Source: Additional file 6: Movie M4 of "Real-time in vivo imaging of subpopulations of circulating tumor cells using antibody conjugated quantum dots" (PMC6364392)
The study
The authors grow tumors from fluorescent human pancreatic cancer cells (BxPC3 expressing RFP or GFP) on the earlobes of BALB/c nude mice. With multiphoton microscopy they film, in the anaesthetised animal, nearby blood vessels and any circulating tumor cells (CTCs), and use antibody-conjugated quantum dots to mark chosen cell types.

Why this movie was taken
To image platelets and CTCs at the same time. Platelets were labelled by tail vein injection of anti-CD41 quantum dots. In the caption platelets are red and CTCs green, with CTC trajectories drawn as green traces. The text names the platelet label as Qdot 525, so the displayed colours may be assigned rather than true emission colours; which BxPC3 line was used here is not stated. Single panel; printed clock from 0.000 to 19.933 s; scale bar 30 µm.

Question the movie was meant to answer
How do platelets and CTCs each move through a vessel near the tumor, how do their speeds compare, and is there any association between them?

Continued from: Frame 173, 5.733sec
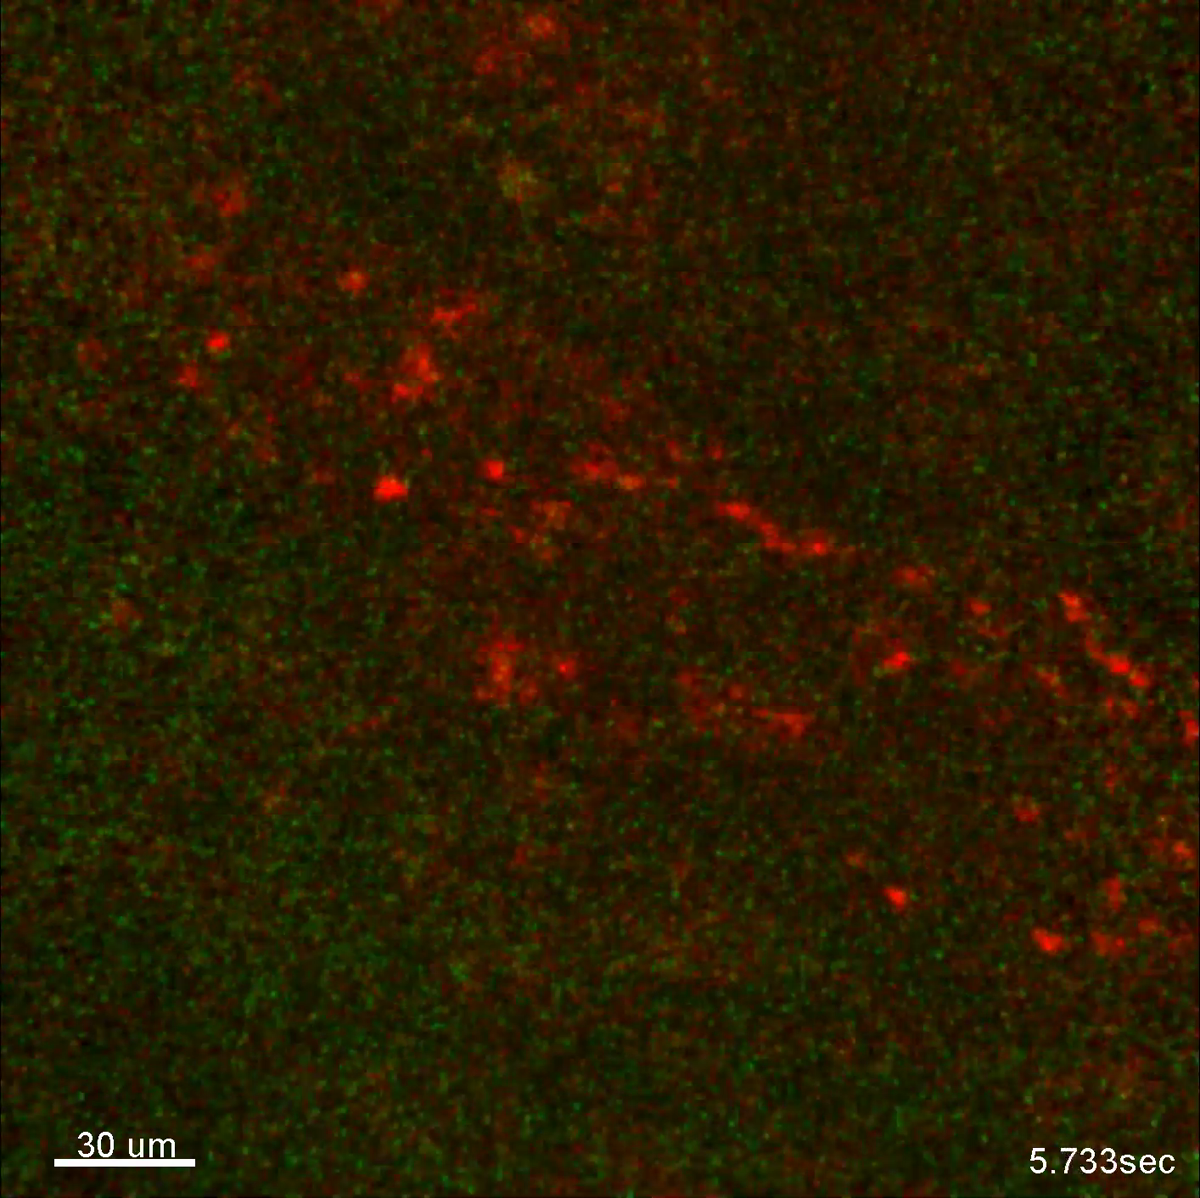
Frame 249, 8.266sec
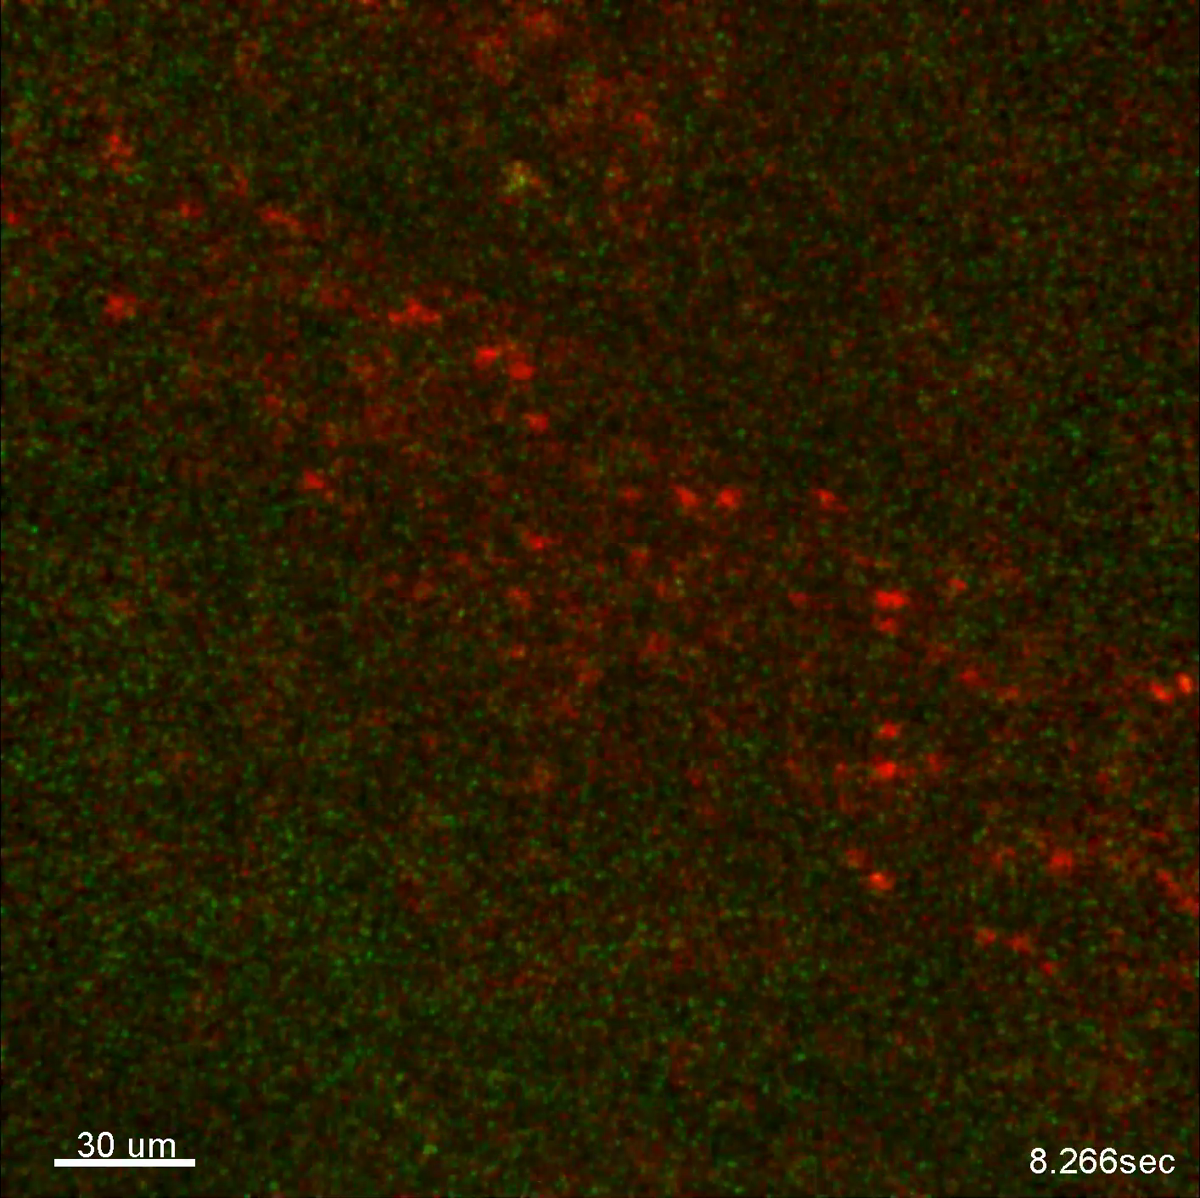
Blood carries three more marked CTCs, each at about the pace of the flow around it and without a visible platelet escort. One is marked from 6.00 to 6.50 s and covers about 71 µm near the lower side of the stream, averaging roughly 140 µm/s and dipping to about 50-100 µm/s between dips and beats of the flow; the nearest distinct platelet is about 16 µm away at 6.17 s. Another jumps about 22 µm in one frame near 7.35 s, roughly 650 µm/s, as a fresh surge sweeps the platelets. A third travels close to the upper margin from 7.70 to 7.80 s at about 100-220 µm/s.

The two resting platelets in the side vessel stay within about 1-2 µm until 7.40 s, then step about 4-5 µm upstream with that surge, while a stationary patch elsewhere stays put. Surges near 0.25, 2.7, 5.1 and 7.4 s now make a regular series, and the side vessel advances only with them.

In a second narrow vessel, which leads away from the lower margin farther upstream, a faint CD41 spot settles by about 6.7 s and stays within 1-2 µm through the surge. It is the best candidate so far for true adhesion, though nothing grows on it. At 7.83 s platelets farther downstream form an open arc about 35 µm across, absent by 8.27 s and probably a chance grouping.

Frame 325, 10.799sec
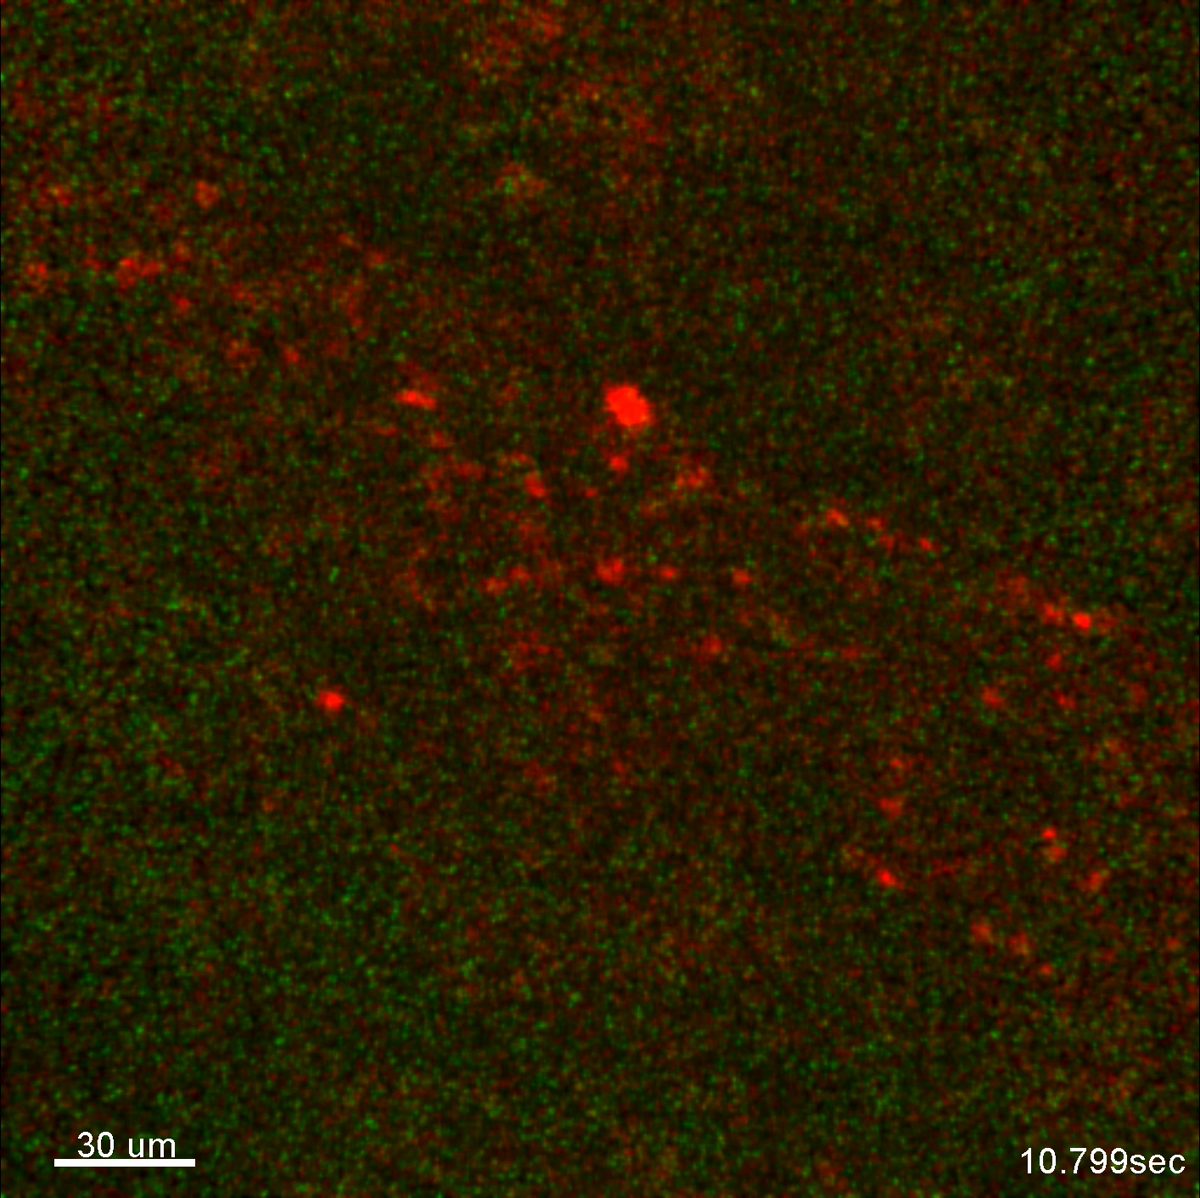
A large CD41-positive body travels along the upper margin of the stream, probably slowed by the vessel wall. It enters upstream by 9.10 s as a loose clump and by 10.80 s looks compact, about 10 µm across. It averages about 90-120 µm/s until 9.97 s, then about 60 µm/s. Drag or transient adhesion at the wall could explain this. It may be a small platelet aggregate or a leukocyte carrying platelets; a platelet-coated CTC is possible, but no tumor-cell signal accompanies it.

A CTC passes this body and leaves it behind. Its mark first appears at 10.10 s about 9 µm from the body's centre, then moves at roughly 170 µm/s, so the gap is about 18 µm by 10.23 s and 35 µm by 10.43 s. Single platelets come within about 3-4 µm of the mark, but none keeps its place beside it. A further run from 10.60 to 10.73 s, farther downstream at about 190 µm/s, may be the same cell. Close passage without capture argues against stable binding here.

In the side vessel, one platelet and a short row downstream creep about 2 µm and then step together about 1-3 µm upstream near 9.9 s, when the main stream surges again. Moving as a file, they are better explained by stalled flow than by separate tethers.

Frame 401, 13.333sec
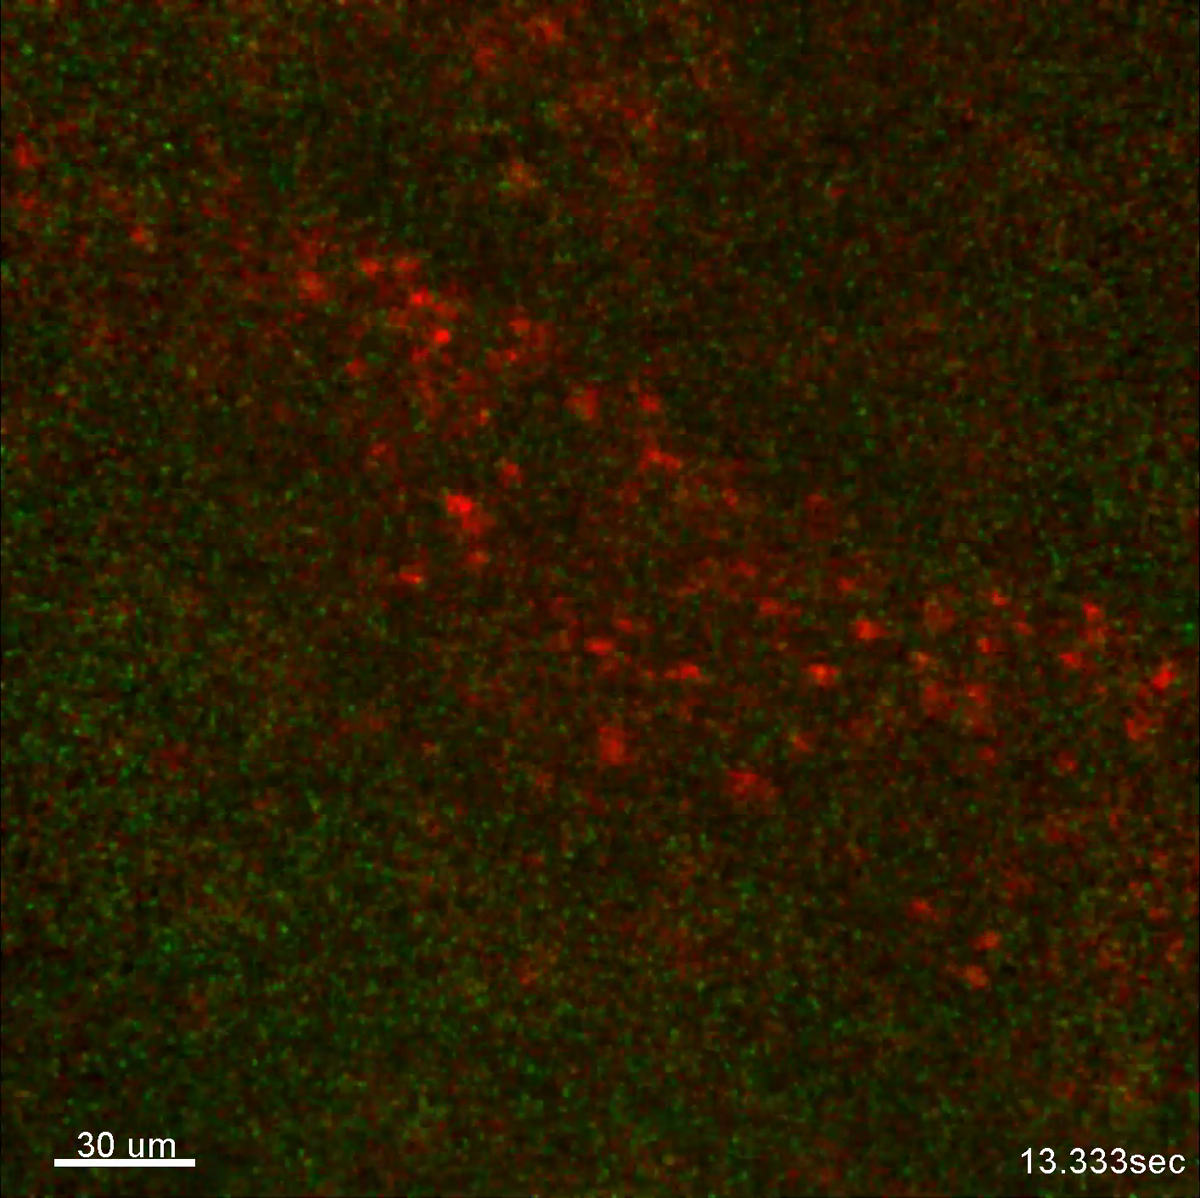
The large CD41-positive body speeds up along the upper margin, so its earlier slowing was temporary rather than the start of arrest. It continues at about 60 µm/s until about 11.1 s, then averages roughly 110 µm/s to 11.63 s and keeps near that pace until it leaves at the downstream edge just after 12.1 s. Release of a brief wall contact or a move into faster plasma could explain this. Its ragged, stretched outline may partly be scan smear, so I still cannot separate a platelet aggregate from a platelet-bearing leukocyte. A CTC is marked from 10.83 to 10.90 s, about 85 µm ahead of the body; it has no platelet within about 9 µm.

The side vessel now shows where it goes. Its leading platelet holds until 12.33 s, then the next main-stream surge, near 12.4 s, sweeps it about 45 µm upstream in under 0.2 s, at several hundred micrometres per second. It drifts another 9 µm upstream, pauses by 12.9 s, then turns and moves downstream along the lower margin. A small venule running antiparallel to the larger one and draining into it would produce exactly this path. The platelet had been parked by stalled flow, not bound, and no aggregate grows where it had rested.

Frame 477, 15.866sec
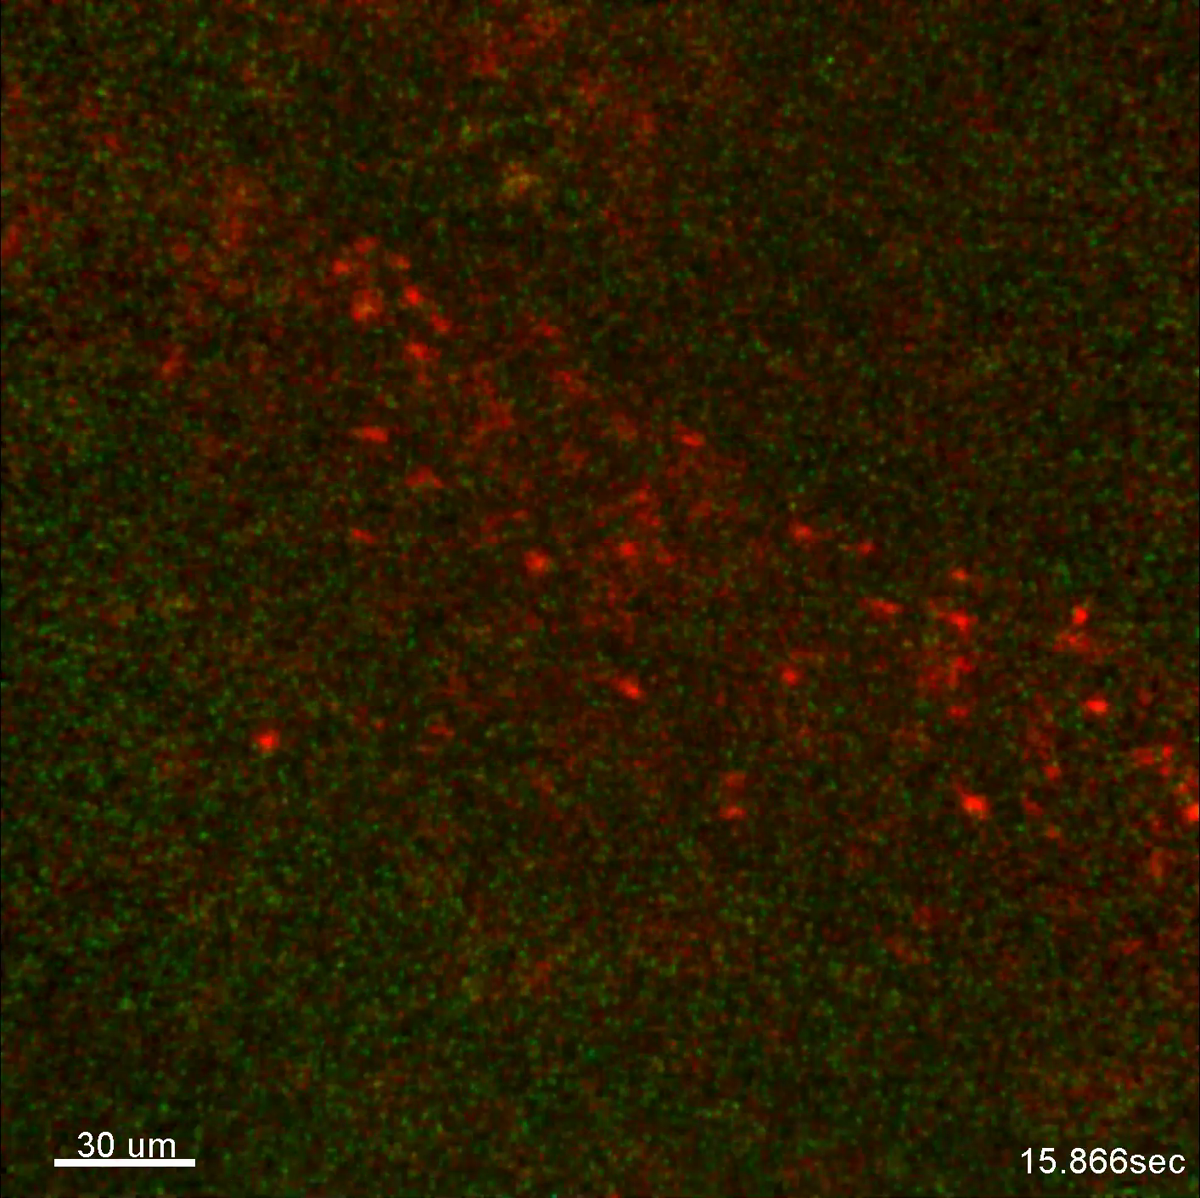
Blood keeps sweeping platelets past the tumor, and none is seen to build a thrombus. Platelets crowd toward the upper margin around 13.77-14.17 s, but by 15.03 s bright platelets are spread across the stream again, so this was a passing near-wall arrangement rather than adhesion.

The platelet released from the side venule, sometimes looking like a small clump, is now carried down the main vessel along its lower margin. It averages about 55, then 65, then 90 µm/s from 13.33 to 14.50 s, as wall drag would allow, and leaves nothing growing behind it. Near 15.0 s the main stream surges again and the next platelet in the file runs upstream, then hovers near the mouth, swinging with the heartbeat.

At 15.87 s a platelet well outside the lower margin is on its way in: since about 15.65 s it has been moving toward the stream at roughly 110-130 µm/s along a thin vessel, probably another tributary. In the nearby vessel leading away from the stream, the faint fixed CD41 spot remains and a brighter one stops beside it at about 15.45 s, so a few platelets probably do adhere there.

No CTC is marked. The two channels overlap persistently only in the stationary patch outside the stream, probably autofluorescent tissue rather than a platelet-bound CTC, so this interval gives no evidence of association.

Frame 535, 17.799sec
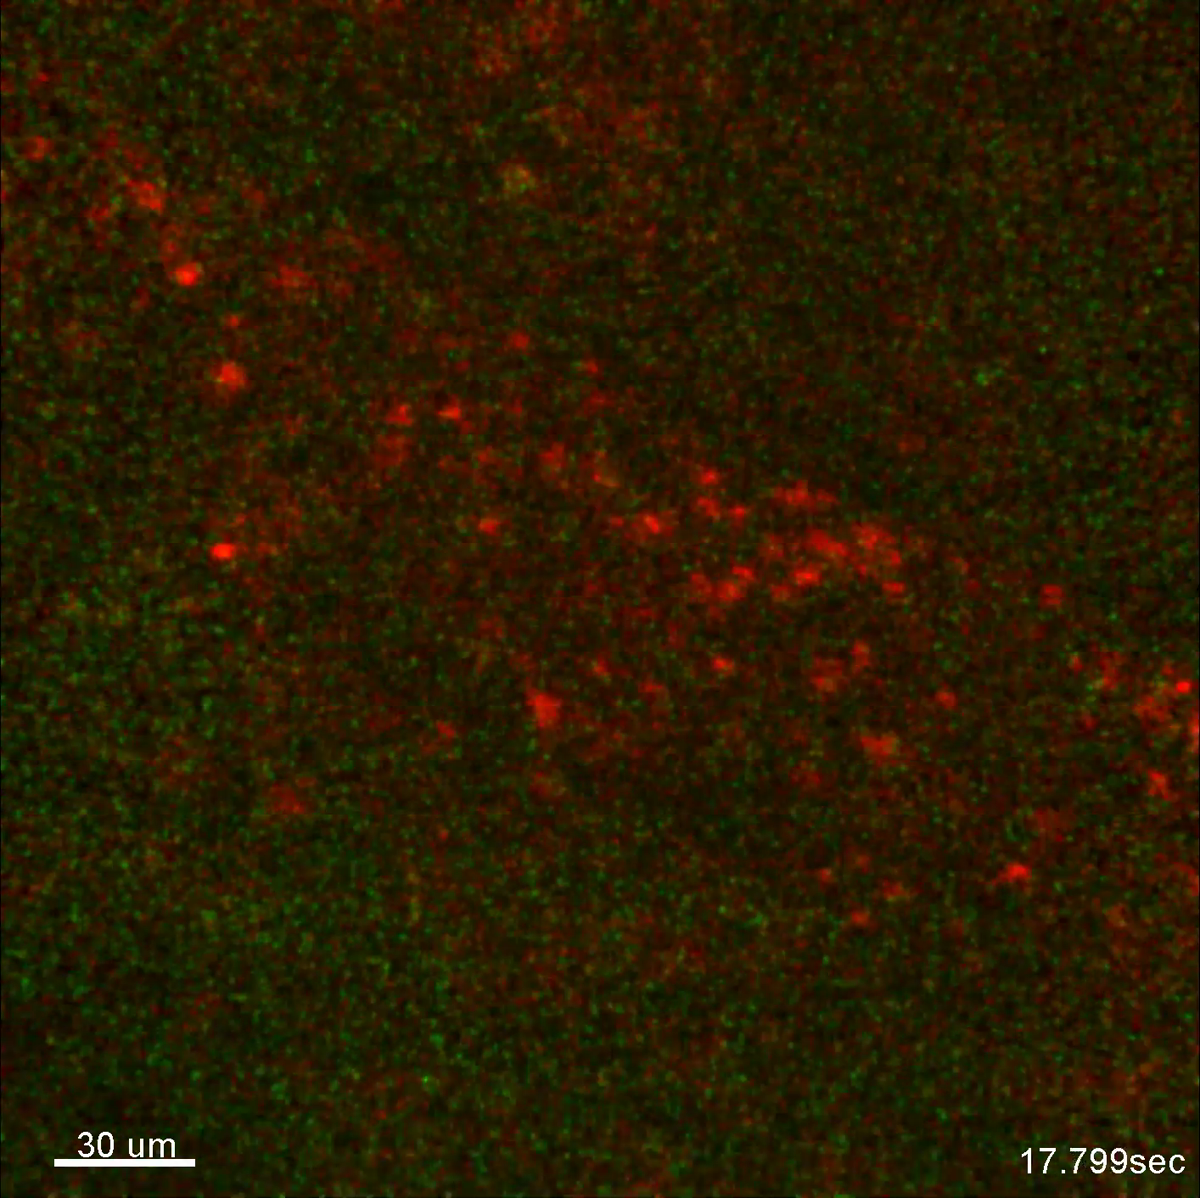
Blood keeps moving platelets along the upper margin as a loose near-wall layer, not a growing deposit. Platelets concentrate along that margin from 16.20 s, and by 17.47 s a broken row follows it for roughly 130 µm. At 17.80 s many upstream places are empty, and a crowded patch about 45 µm long lies farther downstream. Gaps between its spots suggest neighbouring platelets in flow more than a fused aggregate, though aggregation cannot be excluded. The groups in this layer advance more slowly than mid-stream platelets, as wall drag would cause without adhesion.

The isolated platelet outside the lower margin reaches the edge of the stream by about 16.1 s, delivered by its thin tributary. The platelet hovering near the mouth of the side venule swings about 10 µm in all, with a ripple of five beats per second, until a surge near 17.3 s sweeps it upstream. That surge again falls about 2.4 s after the one before it, and the platelets parked behind it step forward once.

By 17.63 s a faint, spotted disc about 14 µm wide enters far upstream in the lower half of the stream and is carried along at roughly 210 µm/s. It could be a loose platelet group or a cell dotted with platelets. No CTC is marked, leaving association untested here.

